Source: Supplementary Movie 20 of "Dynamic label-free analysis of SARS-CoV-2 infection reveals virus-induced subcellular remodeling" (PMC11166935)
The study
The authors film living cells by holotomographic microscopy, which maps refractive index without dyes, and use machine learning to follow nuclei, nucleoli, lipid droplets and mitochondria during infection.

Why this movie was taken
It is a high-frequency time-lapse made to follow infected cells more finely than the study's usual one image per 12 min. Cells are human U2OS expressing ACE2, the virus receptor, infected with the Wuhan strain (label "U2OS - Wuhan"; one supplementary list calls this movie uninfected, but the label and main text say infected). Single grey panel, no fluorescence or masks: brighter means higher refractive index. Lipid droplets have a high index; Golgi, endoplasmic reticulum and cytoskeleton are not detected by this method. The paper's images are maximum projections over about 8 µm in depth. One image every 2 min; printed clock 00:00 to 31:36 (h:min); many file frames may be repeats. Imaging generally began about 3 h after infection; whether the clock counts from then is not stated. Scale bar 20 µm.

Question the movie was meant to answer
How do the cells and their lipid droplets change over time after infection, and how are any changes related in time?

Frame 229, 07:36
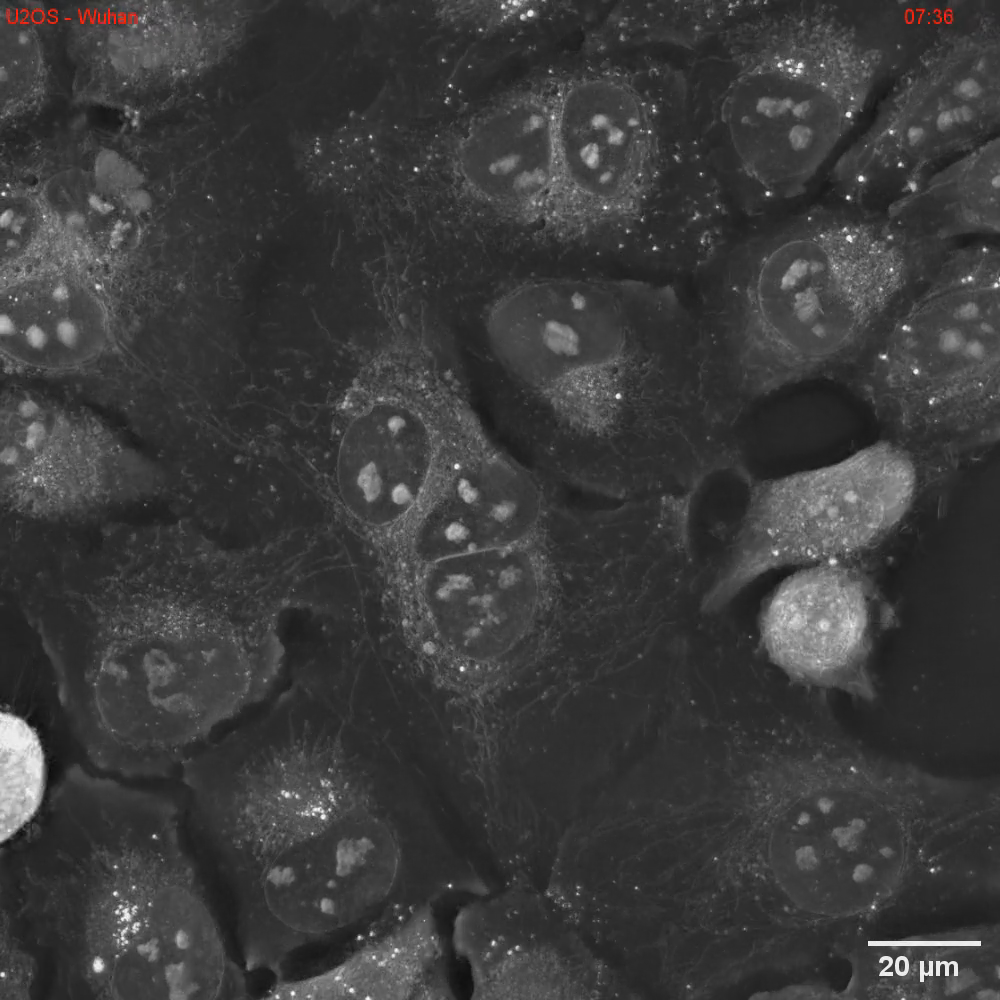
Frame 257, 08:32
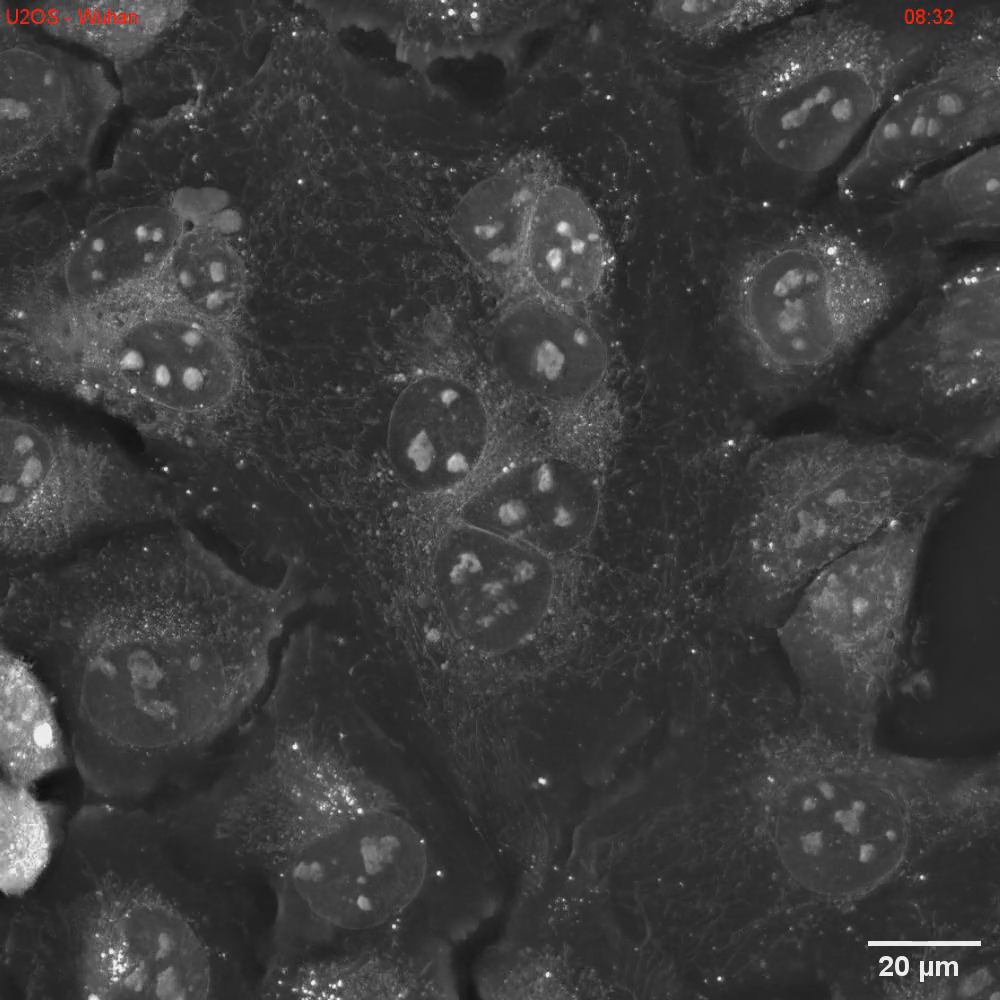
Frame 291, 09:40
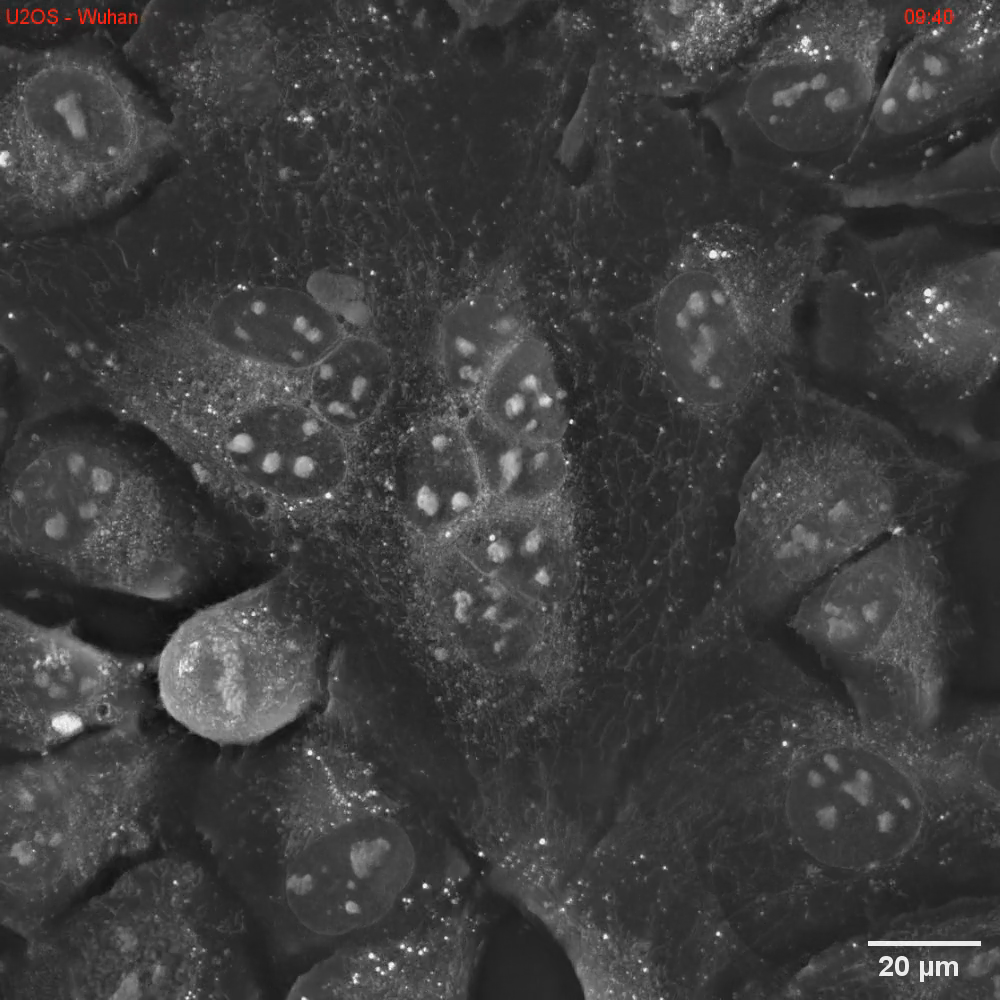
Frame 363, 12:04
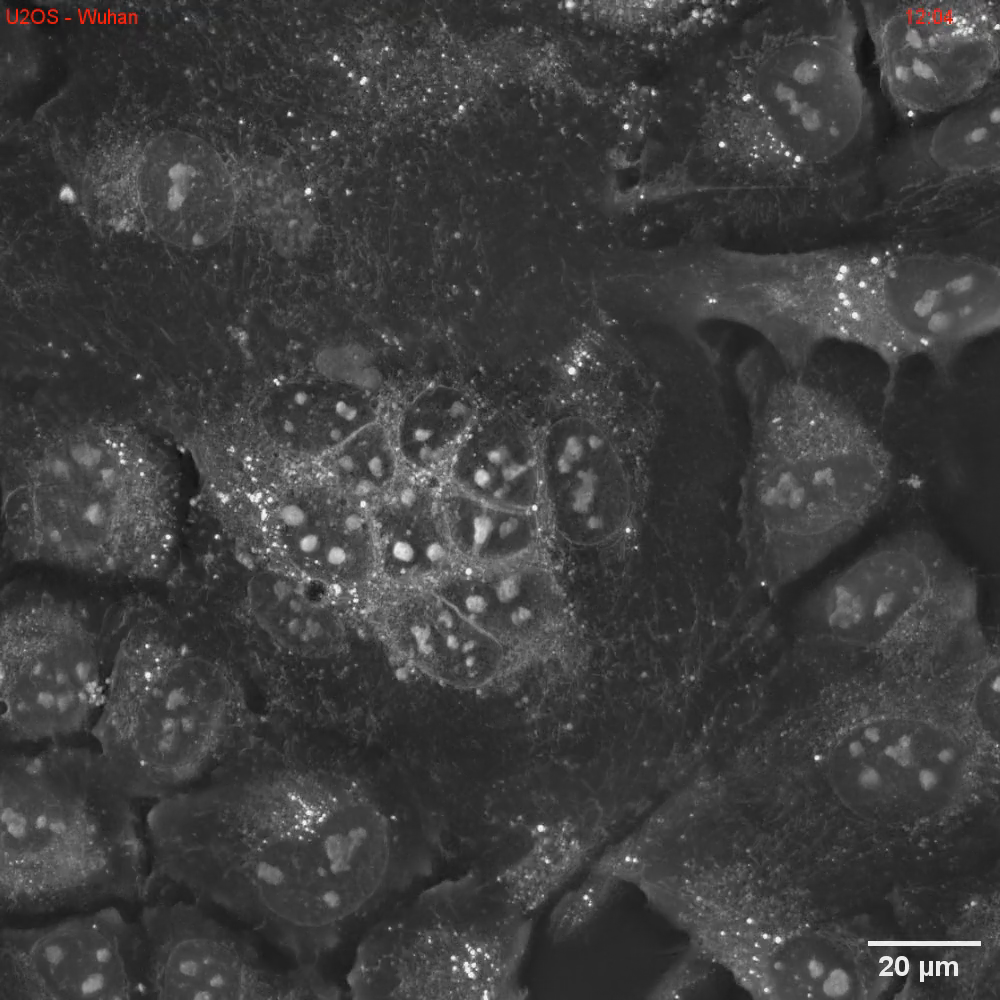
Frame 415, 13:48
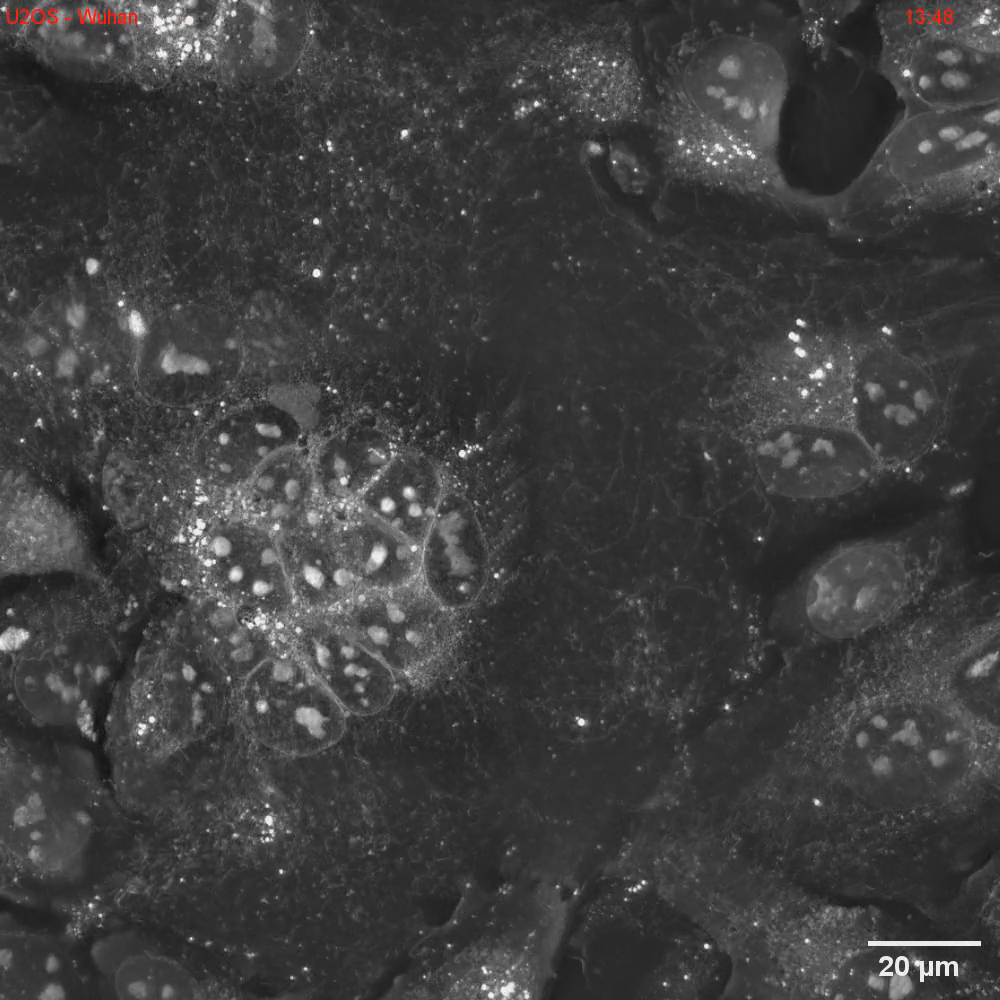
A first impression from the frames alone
A nucleus-like body lacks nucleoli for about 24 h after its cell met a dividing cell. Seen: a smooth, evenly grey, lobed body without nucleoli appears where the two-nucleus cell respreads after contact with a mitotic neighbour. It stays with the same nuclei through every rearrangement, is squeezed and rounds up again. Its neighbours keep distinct nucleoli throughout. Inference: it may be a chromosome set rebuilt inside interphase cytoplasm that never restarted its ribosomal genes. Established: nucleoli normally re-form soon after mitosis, so a full day without them would be unusual. Engulfed material or a protein-rich inclusion remains possible.

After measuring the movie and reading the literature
A smooth, nucleolus-free body persists in a syncytium
In one movie of coronavirus-infected human cells, one small, smooth lump appeared as a cell respread beside a dividing neighbour and lasted about 24 hours; it may be half of the neighbour's chromosomes that never rebuilt a normal nucleus, but no DNA stain tests this and it was seen once.

What cannot be tested comes first: this label-free movie has no DNA, envelope or nucleolar marker, so whether the body is a nucleus, and why it lacks nucleoli, remain inference. It is one body from one event.

The body itself is real. It appears when a rounded cell respreads at frames 211-217 and can be followed to frame 949, about 24 h. In the images it is smooth throughout. Outlined late cores have an SD of 5-7, against 20-32 in five of six discs over neighbouring nuclei. That contrast is partly helped by the outlining, which selects a brightness range; uncorrected discs on the body gave 10-20, probably through overlap with edges and droplets. It covers mostly 65-92 um2 early, about 45 later and about 30 at the end, and goes from three lobes to one block. It does not swell as a daughter nucleus would.

How it arose is more informative than the first reader noted. A neighbour with condensing chromatin rounds up beside a two-nucleus cell. Between 197 and 199 that spread cell is replaced by a rounded one, and at 201 a small round cell carrying a bright plate is joined to it by a neck. A thin bridge then points at the new body. I infer fusion near anaphase, with one chromosome set leaving in the small daughter and the other staying behind. Nuclei resembling the two originals remain beside the body. The link is broken at 203-209, when the syncytium is mostly out of the field and a third nucleus enters unseen.

The comparisons are mixed. The likely sister becomes a large mottled nucleus, but texture separated it from the body in only one of three frames. One ordinary daughter pair regained nucleoli within 30-45 min, and another division beside the rosette gave a mottled nucleus. Thus neither of the two other divisions followed gave a smooth body.

A protein-rich inclusion is the chief rival, since no envelope is resolved and the lobes merge. I put retained chromatin at about 50%. Silent ribosomal genes are a further, untested step.

Three other syncytium movies showed no such body, but no clear mitotic fusion either. The text read, the supplement search and Fig. 7 do not report it. Micronuclei in spike syncytia are known (PMC8530504); only the live origin of this one body is left as new. H2B and lamin reporters across many mitotic fusions would decide.

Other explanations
1. Protein-rich or viral inclusion, or compacted membrane, about 25%. For: smooth, even, lobes merge, shrinks, no rim. Against: already full-sized within minutes of one mitosis, and lies at the bridge.
2. Engulfed or dying fragment, or pyknotic chromatin, about 14%. For: dense, shrinking. Against: no vacuole seen and no fragmentation in 24 h. A chromatin set that died after mitosis would overlap with the main reading.
3. Pre-existing object, or herniation of a nucleus, uncovered on respreading, about 10%. For: it touches the small nucleus at 217-237, and a third nucleus entered while the cell was off-field. Against: not visible in the two-nucleus cell at 163-197.
4. Focus or display artefact, about 1%: it moves with its nuclei for 24 h with sharp edges.
Also not excluded within these: the small nucleus, rather than the body, is the rebuilt chromosome set. It has clumped nucleoli by 219-245, but these resemble the upper nucleus of the original cell; the matching was by eye.

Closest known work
Nearest opened: PMC8530504 (abstract; keyword search of the text matched only its reference list). It reports micronuclei, about 4 per syncytium, in SARS-CoV-2 spike/ACE2 syncytia. Same: small abnormal DNA bodies in such syncytia. Differs: there the DNA and damage markers are stained; here there is no stain, but a live origin beside one mitosis and 24 h of persistence. That one live origin is all that is left as new.
Not opened (abstracts only): PMC7502055, micronuclei mostly persist in long HeLa-H2B imaging (drug-induced, no fusion). PMC7408173, factors needed for nuclear reassembly after mitosis (no fusion). PMC8242027 and PMC6721583, premature chromosome condensation, the former by mitotic-interphase fusion.
From memory, not tested: classical cell-fusion work on mitotic chromosomes in interphase cytoplasm.

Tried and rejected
Automatic outlining in mid-movie frames failed where cytoplasm matched the body's brightness. Fixed-offset late discs gave SD 10-20 and one excess of 78: against evenness if taken at face value, probably overlapping edges and droplets, not rerun. The body-sister texture test was null in 2 of 3 frames. A second grey mass at the left of the rosette (561-919) seems to lie inside an outlined nucleus and was not counted as a repeat. A later division beside the rosette gave a mottled nucleus, not a smooth body. In Movie 8 a round cell resting on a syncytium respread as separate cells.

